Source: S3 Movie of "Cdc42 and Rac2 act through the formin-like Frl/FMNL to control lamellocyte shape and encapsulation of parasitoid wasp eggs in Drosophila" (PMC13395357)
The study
Lamellocytes are large, flat blood cells of Drosophila larvae that take part in enclosing the eggs of parasitoid wasps. The authors use high-resolution imaging, atomic force microscopy and lamellocyte-specific RNAi to examine their cytoskeleton, shape and function.

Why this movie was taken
It is part of the basic description of isolated lamellocytes, with no RNAi or drug. The cells come from larvae carrying hop[Tum-l], a gain-of-function JAK/STAT pathway mutation that produces many lamellocytes without wasp infection. They were released into culture medium and plated on concanavalin A-coated imaging chambers. Lifeact-GFP, driven by Tep4-Gal4, labels F-actin and is shown in greyscale; overall brightness can also depend on how strongly each cell expresses the reporter. Single panel, spinning-disk confocal, one image every 60 s for 8 h; the printed clock (h:min) runs from 00:00 to 08:00. Scale bar 10 µm.

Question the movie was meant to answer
How do the shape and F-actin organisation of isolated lamellocytes behave over several hours on a concanavalin A-coated surface?

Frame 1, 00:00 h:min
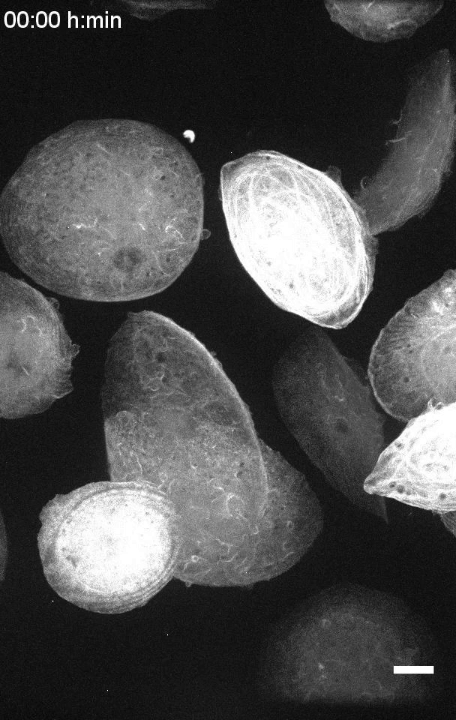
Lamellocytes are large, flat blood cells that larvae normally produce after wasp attack, spreading over the parasitoid egg and joining other hemocytes in a capsule. Here overactive JAK/STAT signalling (hop[Tum-l]) has produced them without a wasp. Their flat shape must depend on how cortical actin, filament bundles and adhesion share the load. Concanavalin A binds surface sugars, so it holds the cells down without necessarily engaging integrins as an egg or tissue surface would. The movie asks whether isolated cells then keep their form, spread, polarise or remodel their actin.

At the start the cells are already broad discs or pointed ovals, many 30–50 µm across, and some lie over one another. Lifeact-GFP shows F-actin in a thin cortical rim, a fine meshwork over the cell face with short, curly filaments or folds, and, in the most strongly labelled cells, long bundles curving parallel to the edge. Such circumferential bundles could act as hoops that brace the disc, though that is a guess. Most margins are smooth, with only small ruffles or blebs and no broad leading lamella, so no cell looks polarised for migration. The large brightness differences may reflect reporter expression as much as F-actin content.

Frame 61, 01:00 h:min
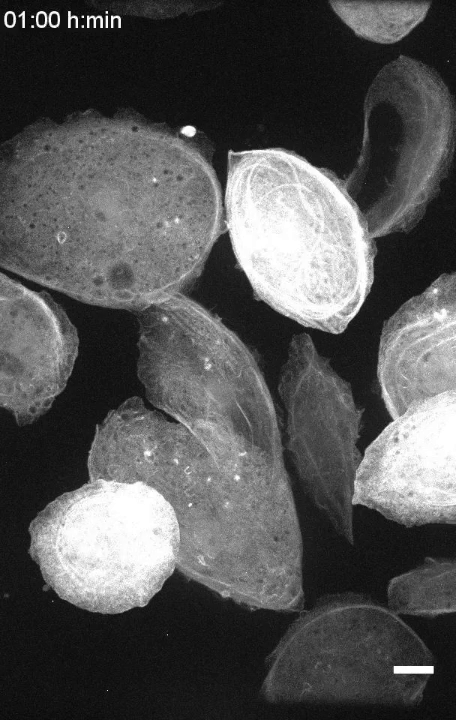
The lamellocytes are reshaping in place, with F-actin shifting from the cell face to the edge. The short curly structures, plentiful at first, thin out within about 20–30 min. Meanwhile the large disc gains a sharp continuous actin rim and lengthens into an oval, and one of the overlapping cells builds long arcs parallel to its edge. Such quick loss suggests that the curls were surface folds or short-lived actin assemblies, perhaps flattened as the cells settled, though a change in focal plane could contribute.

Small ruffles and a thin frill now extend beyond the rim in several cells, so the margin is active all round without a single leading front. The weakly labelled oval narrows into a spindle, probably because bundles align and tension runs along one axis. The crescent-shaped cell shows a dark gap bounded by a thin actin strand from about 30 min, either an opening or a part out of focus. The strongly labelled oval barely changes shape, consistent with its dense bundles bracing it.

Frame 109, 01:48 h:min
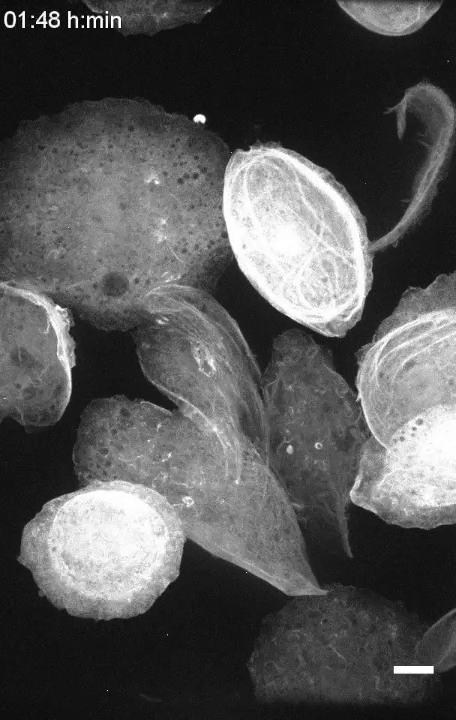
The lamellocytes are switching between a braced form and a spread one, and neighbours do so independently. The large disc loses its sharp actin rim over about 30 min as its margin advances beyond the old rim as a thin, ruffled sheet, and the weakly labelled disc below also loses its rim. Probably contractile edge bundles disassemble or relax, letting branched actin push the margin outward. The cell at the left border does the opposite: its frill withdraws while F-actin gathers into a thick rim. The strongly labelled round cell starts to spread, its free edge advancing about 2–3 µm.

The spindle widens into a leaf shape, its long bundles giving way to short, curly actin, so its earlier narrowing was reversible. Curls returning here weaken the idea that they simply flatten as cells settle. In the crescent, the thin strand closing the gap parts between about 01:06 and 01:11. Its free end then shortens and thickens and the cell narrows to a hook, as if the strand had been under tension, though part of a curved cell turning on edge would look similar.

Small actin rings come and go on the overlapping cells within minutes and could be dorsal ruffles or macropinocytic cups. One on the upper cell instead grows steadily from a spot after about 01:19. The strongly labelled oval nearly keeps its outline while its long bundles become more distinct.

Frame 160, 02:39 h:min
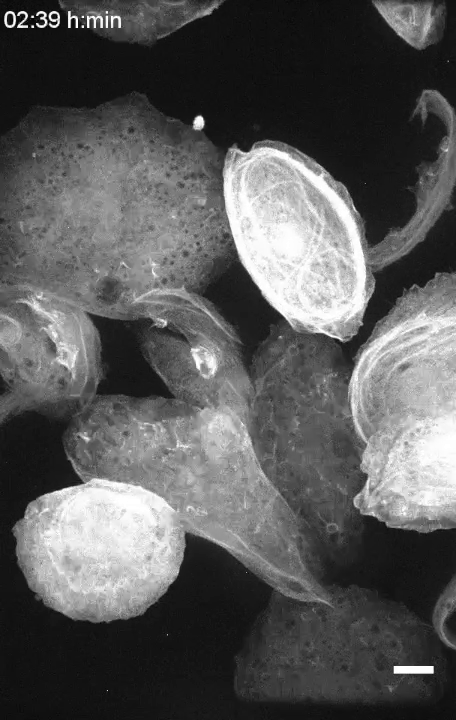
The lamellocytes keep exchanging edge-concentrated F-actin for a spread meshwork, each on its own schedule. In the cell at the left border, a thin sheet pushes past the thick actin rim from about 02:14 and reaches roughly 8 µm beyond it by 02:39, leaving the rim as a broken ridge inside the new margin, where a faint new arc appears. The rim is thus overtaken and probably dismantled behind protrusion. The strongly labelled round cell's inner F-actin ring fades between about 02:00 and 02:15, because the outer margin fills with F-actin, and partly returns by 02:39 as that margin dims again. Its free edge meanwhile moves out about another 2 µm, so actin fills a margin that is still spreading.

The former spindle loses its pointed tail and fills out into a broad oval. The large disc instead becomes angular, its edge bowing inward between corners, as if tension pulls between firmer attachments.

The prominent ring on the upper overlapping cell persists and brightens over 50 min, and from about 02:15 a narrow dark slit opens beside it. This is unlikely to be a brief ruffle or cup; an actin-lined fold or opening fits better. The braced oval keeps its bundle pattern, adding only a small ruffled extension at one tip.

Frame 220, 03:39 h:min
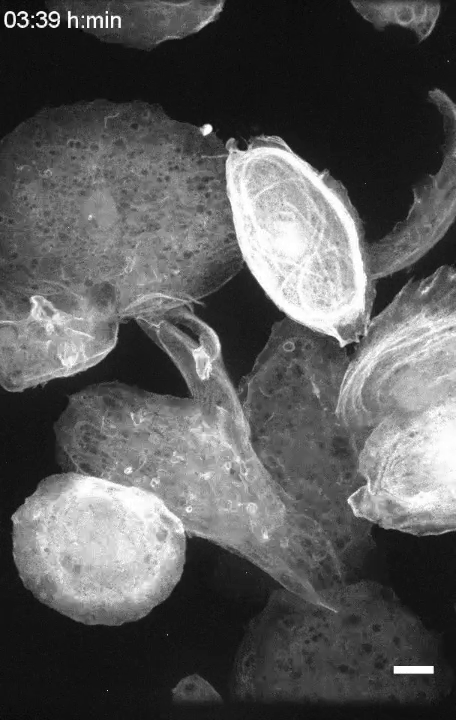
The lamellocytes keep reversing direction, so neither the braced nor the spread form is an endpoint. The large disc loses its corners and inward-bowed edge and rounds out, suggesting that tension between attachments has eased or that the margin has advanced between them. The cell at the left border does the opposite: by 03:19 its rounded margin has flattened, its trailing extension is gone and a sharp actin rim lines the lower edge. Contractile bundles have probably reassembled there.

The narrow part of the upper overlapping cell thins to a strap, and from about 03:19 the slit beside the persistent ring widens into a clear gap between two actin-rich strands. The ring lies at the gap's end, favouring an actin-lined opening or fold under tension. The broader cell below pushes out a thin, meshwork-filled margin at its blunt end, while its branched curls give way to small rings.

At the right, the arc bundles loosen as a spiky frill advances past them. The braced oval keeps its bundles but is not fixed: its tips sharpen as it lengthens and narrows by about 1–2 µm at nearly constant area, perhaps because its bundles contract across it or it is drawn out at its tips.

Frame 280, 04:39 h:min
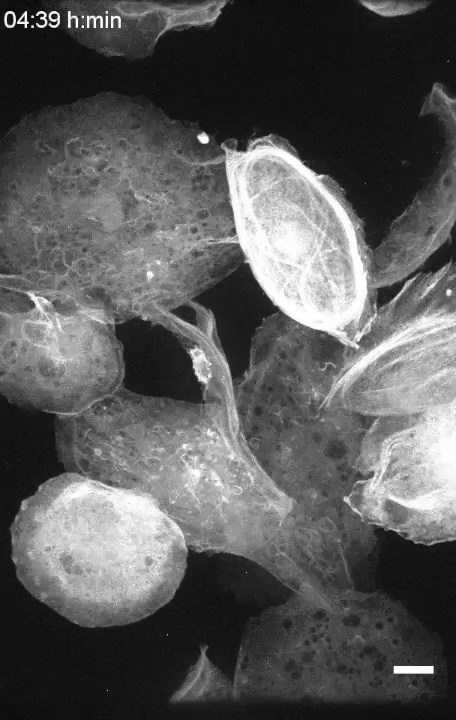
Spreading and bracing continue to alternate, and the cell at the left border has now gone through both: the sharp actin rim it had rebuilt breaks up by about 04:09, and the cell rounds out until its ruffled margin meets the broader overlapping cell. Neither visibly recoils over the next 20–30 min, so contact does not trigger obvious retraction here. By 04:39 the margin has smoothed and fine concentric arcs are forming just inside it.

At the right, the loosened arcs do the reverse, gathering into a tight bundle as that cell draws into a point, probably by bundling and contraction.

Curly actin multiplies across the large disc, mainly after 04:19, while its outline barely changes. The curls therefore need not accompany a shape change. In the broader cell, they gather into a transient tangle.

The sheet beside the strap narrows, leaving the persistent ring at its free edge, where it crumples by 04:39. This favours a fold over an opening. The braced oval keeps its bundles and its area while its slow narrowing continues.

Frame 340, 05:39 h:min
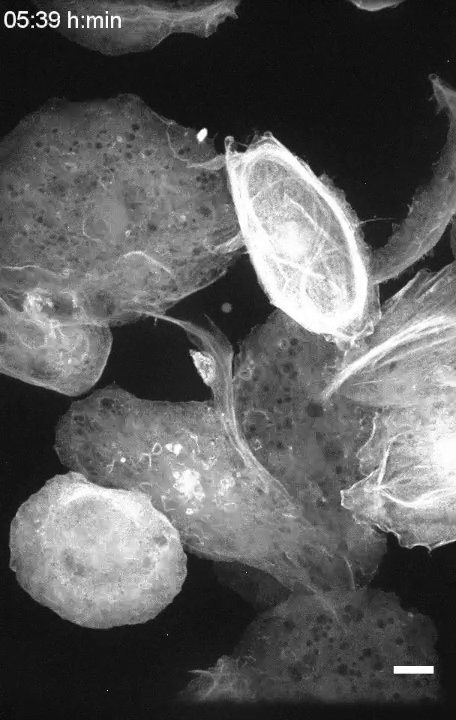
The cell at the left border goes back to bracing, so its edge can reverse repeatedly over hours. Its rounded margin against the broader overlapping cell is now smooth and lined with concentric F-actin arcs, and two large actin-lined round outlines become visible on its face. Its lower edge already begins to draw in after about 05:10, the contact holds until about 05:29, and within the next 10 min the cell pulls away, leaving a gap and a sharp, straightened actin rim. Contractile rim assembly probably outpaces protrusion. The contact was therefore reversible, and the late separation need not be a response to touch.

In the broader cell, the central actin tangle forms repeatedly in nearly the same place: it is densest at about 05:02, loosens into curls by 05:10, and gathers again at about 05:19 and 05:40, each gathering lasting only minutes. Repeated local actin assembly, perhaps dorsal ruffling or macropinocytosis, would fit; hop[Tum-l] lamellocytes do take up fluid-phase dextran (PMC7605353). The cell's blunt end stays within about 1 µm of its starting position. The large disc loses most of its curls with only slight angularity at its edge.

The round cell's outer margin fills with F-actin and then dims, so its inner ring fades and faintly returns with little spreading. The braced oval keeps its bundles but lengthens further, to about 56 by 27 µm, while its lower tip blunts into ruffles.

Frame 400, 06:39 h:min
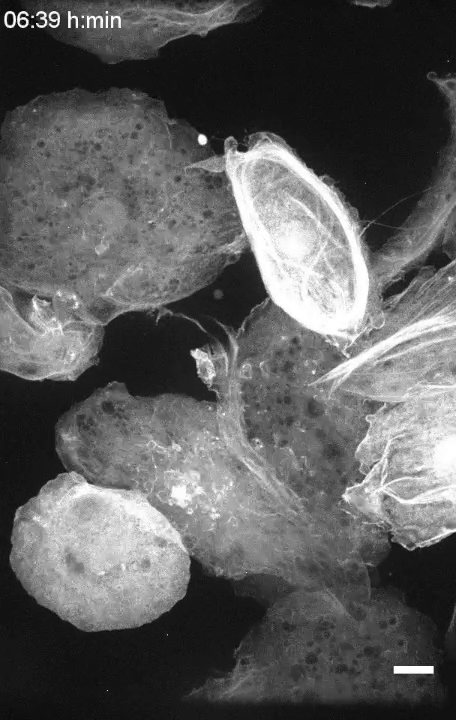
The lamellocytes keep remodelling in place, and the cell at the left border shows that protrusion follows rim loss only after a delay. Its sharp actin rim lasts until about 05:59 while the margin draws back further, then gives way by 06:09–06:19 to small ruffles and folds over the cell face. The margin stays almost still for about 20 min, then begins to bulge outward again beside the large disc after about 06:30, by roughly 2–3 µm at 06:39, while the lower edge stays drawn in. Losing the edge bundles may therefore permit protrusion without setting it off at once. The large disc's outer margin also advances, by about 2–4 µm.

The strap thins to a thread near the large disc, while its bundles splay and soften where it meets the broader cell. This suggests slow narrowing and unbundling, with the fine side spikes perhaps marking remaining attachments or retraction fibres.

In the broader cell, the actin tangle keeps re-gathering until about 05:56, disperses into rings and curls by about 06:00, and is compact again in the same region between 06:31 and 06:45, supporting repeated local assembly. The round cell's inner ring fades again as its outer margin fills with F-actin. The braced oval holds its bundles and its narrowed shape.

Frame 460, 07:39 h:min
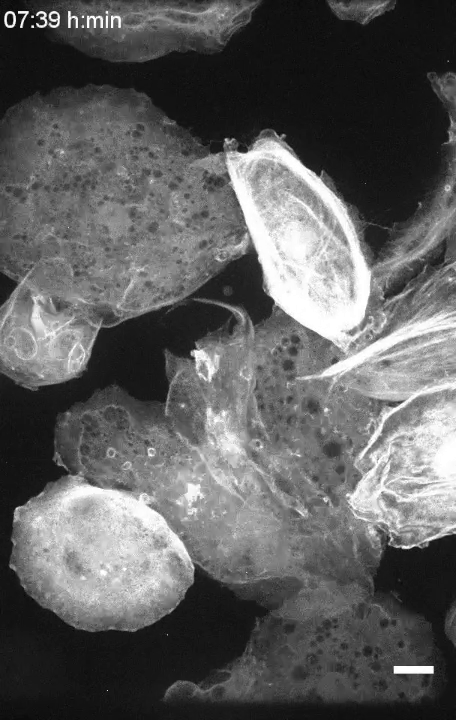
The lamellocytes can still spread after more than seven hours, and the narrowed strap shows it most clearly. From about 06:50 a pointed thin margin juts out beside it, its bundles splay, and F-actin gathers patchily between them; by 07:39 a thin sheet with its own actin-lined, pointed margin reaches past the crumpled fold and over the broader cell. Branched actin probably pushes this margin out as the bundles loosen, though which overlapping cell owns it is uncertain. The strap's narrowing was therefore not a one-way retraction, although a thin thread still reaches toward the large disc.

The cell at the left border moves in two directions. Its margin facing the gap stays advanced until about 07:10, then draws back about 3 µm and straightens under a sharp actin rim by 07:39. Meanwhile, from about 07:15, a thin fold extends over the large disc. The large round actin outlines already on its face stand out more sharply; their persistence over hours fits folds or large vesicles better than dorsal ruffles.

The broader cell's tangle disperses and re-forms once more, and the round cell regains its inner ring as its outer margin dims, with little shape change. The braced oval keeps its bundles and narrow form.

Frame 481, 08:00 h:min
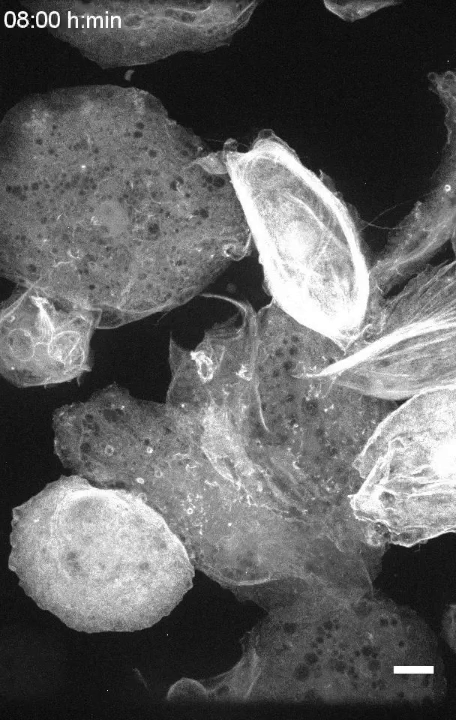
The lamellocytes end the movie still remodelling, with no sign of settling into a common form. In the broader cell, the compact actin tangle breaks into curls and small rings within about 3 min, and only scattered small clumps gather afterwards, so each gathering is short-lived and local turnover probably continues.

The sheet from the strap keeps its advanced position, but its actin-lined inner margin loses definition and the dense F-actin patch spreads into a softer mesh. Bundles and patches are probably being dismantled there, while a fine arc beside the strap sharpens. In the cell at the left border, the straight actin rim facing the gap persists and its free corner bears short spikes from about 07:47, probably retraction fibres. The fold over the large disc stays extended and dims only in the last few minutes, when a slight focal change could contribute.

The round cell's outer margin brightens, blurring its inner ring with little shape change. The braced oval keeps its bundles, but over 8 h it has lengthened from about 46 to 57 µm and narrowed from 32 to 26 µm at constant area. Over 8 h, then, these isolated cells stay largely in place: most repeatedly exchange bundled for meshwork actin, while the most strongly bundled cell changes slowly and in one direction. That link to bundling remains correlative.

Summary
Lamellocytes are flat blood cells that help enclose parasitoid eggs. In these isolated cells, F-actin is organised as cortical rims, curved bundles or a fine meshwork. Probably branched actin pushes thin margins outward while contractile bundles draw edges in, though neither mechanism was tested.

The cells are already broad at 00:00. By 01:00 the large disc has gained a sharp actin rim, which it loses by 01:48 as its margin spreads. The strand closing the crescent's gap parts at about 01:06–01:11 and the cell narrows to a hook. The weakly labelled spindle widens into a broad oval by 02:39. The cell at the left border rebuilds its rim by 03:19, rounds out after 04:09, draws back by 05:39, bulges out again after about 06:30 and straightens under a new rim by 07:39. The strap narrows until about 06:39, then a sheet spreads beside it by 07:39. In the broader cell, an actin tangle gathers and disperses every few minutes, mainly after 04:20.

Two cells change mostly in one direction. The round cell's free edge advances about 5–7 µm, mainly between 00:40 and 02:40, while its outer F-actin later brightens and dims. The most strongly bundled oval lengthens from about 46 to 57 µm and narrows from 32 to 26 µm at nearly constant area, without the reversals of its neighbours.

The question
The movie answers the question clearly at a descriptive level. Isolated lamellocytes stay largely in place on concanavalin A but remain dynamic for 8 h. Shape and F-actin change over minutes to hours, cells reverse independently, and no common final form appears. The clearest evidence is rim loss and spreading in the large disc (01:00–01:48), reversals at the left border (03:19, 04:39, 05:39, 06:39) and late spreading beside the strap (06:39–07:39). Net spreading of several cells accompanies these reversals (compare 00:00 with 08:00).

The movie answers only partly how actin controls shape: no perturbation here tests bracing or contraction, overlapping cells obscure ownership, and brightness cannot be compared between cells as F-actin content. In the study's companion drug movie, a latrunculin A-treated lamellocyte replaces its smooth margin with long spikes yet stays spread, so edge organisation and overall flatness may depend on actin to different degrees.

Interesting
1. Recurring actin tangle. In the broader cell it gathers in much the same region, for example at about 05:02, 05:40 and 06:39, each time for minutes. This could mark dorsal ruffling or macropinocytosis. hop[Tum-l] lamellocytes do take up fluid-phase dextran (PMC7605353). I am confident that it recurs, but not of its function. Dextran uptake with a membrane marker, with and without Arp2/3 inhibition, would test this.

2. Bundles and slow elongation. The strongly bundled oval steadily elongates while weakly bundled neighbours reverse. Bundles may resist rapid reshaping yet slowly narrow the cell, but this is one cell, and high Lifeact expression could itself alter actin: in human stem cells, Lifeact changes stress fibres dose-dependently (PMC6397297). The elongation is clear; confidence in its cause is low. Phalloidin staining, a different actin reporter, and local laser cutting or myosin inhibition would help separate these explanations.

3. Round reporter-poor spots. These are conspicuous in the large disc by 01:00 and in the lowest cell from about 02:40, and persist at 08:00. They may be vacuoles, perhaps linked to uptake, or pre-existing structures revealed by flattening or focus. The study's movie of capping protein-depleted lamellocytes is described as showing F-actin rings around vesicular structures, so some small rings here may be similar. Their appearance is clear, their identity uncertain. Z-stacks with membrane, endosomal and lysosomal markers would distinguish these.

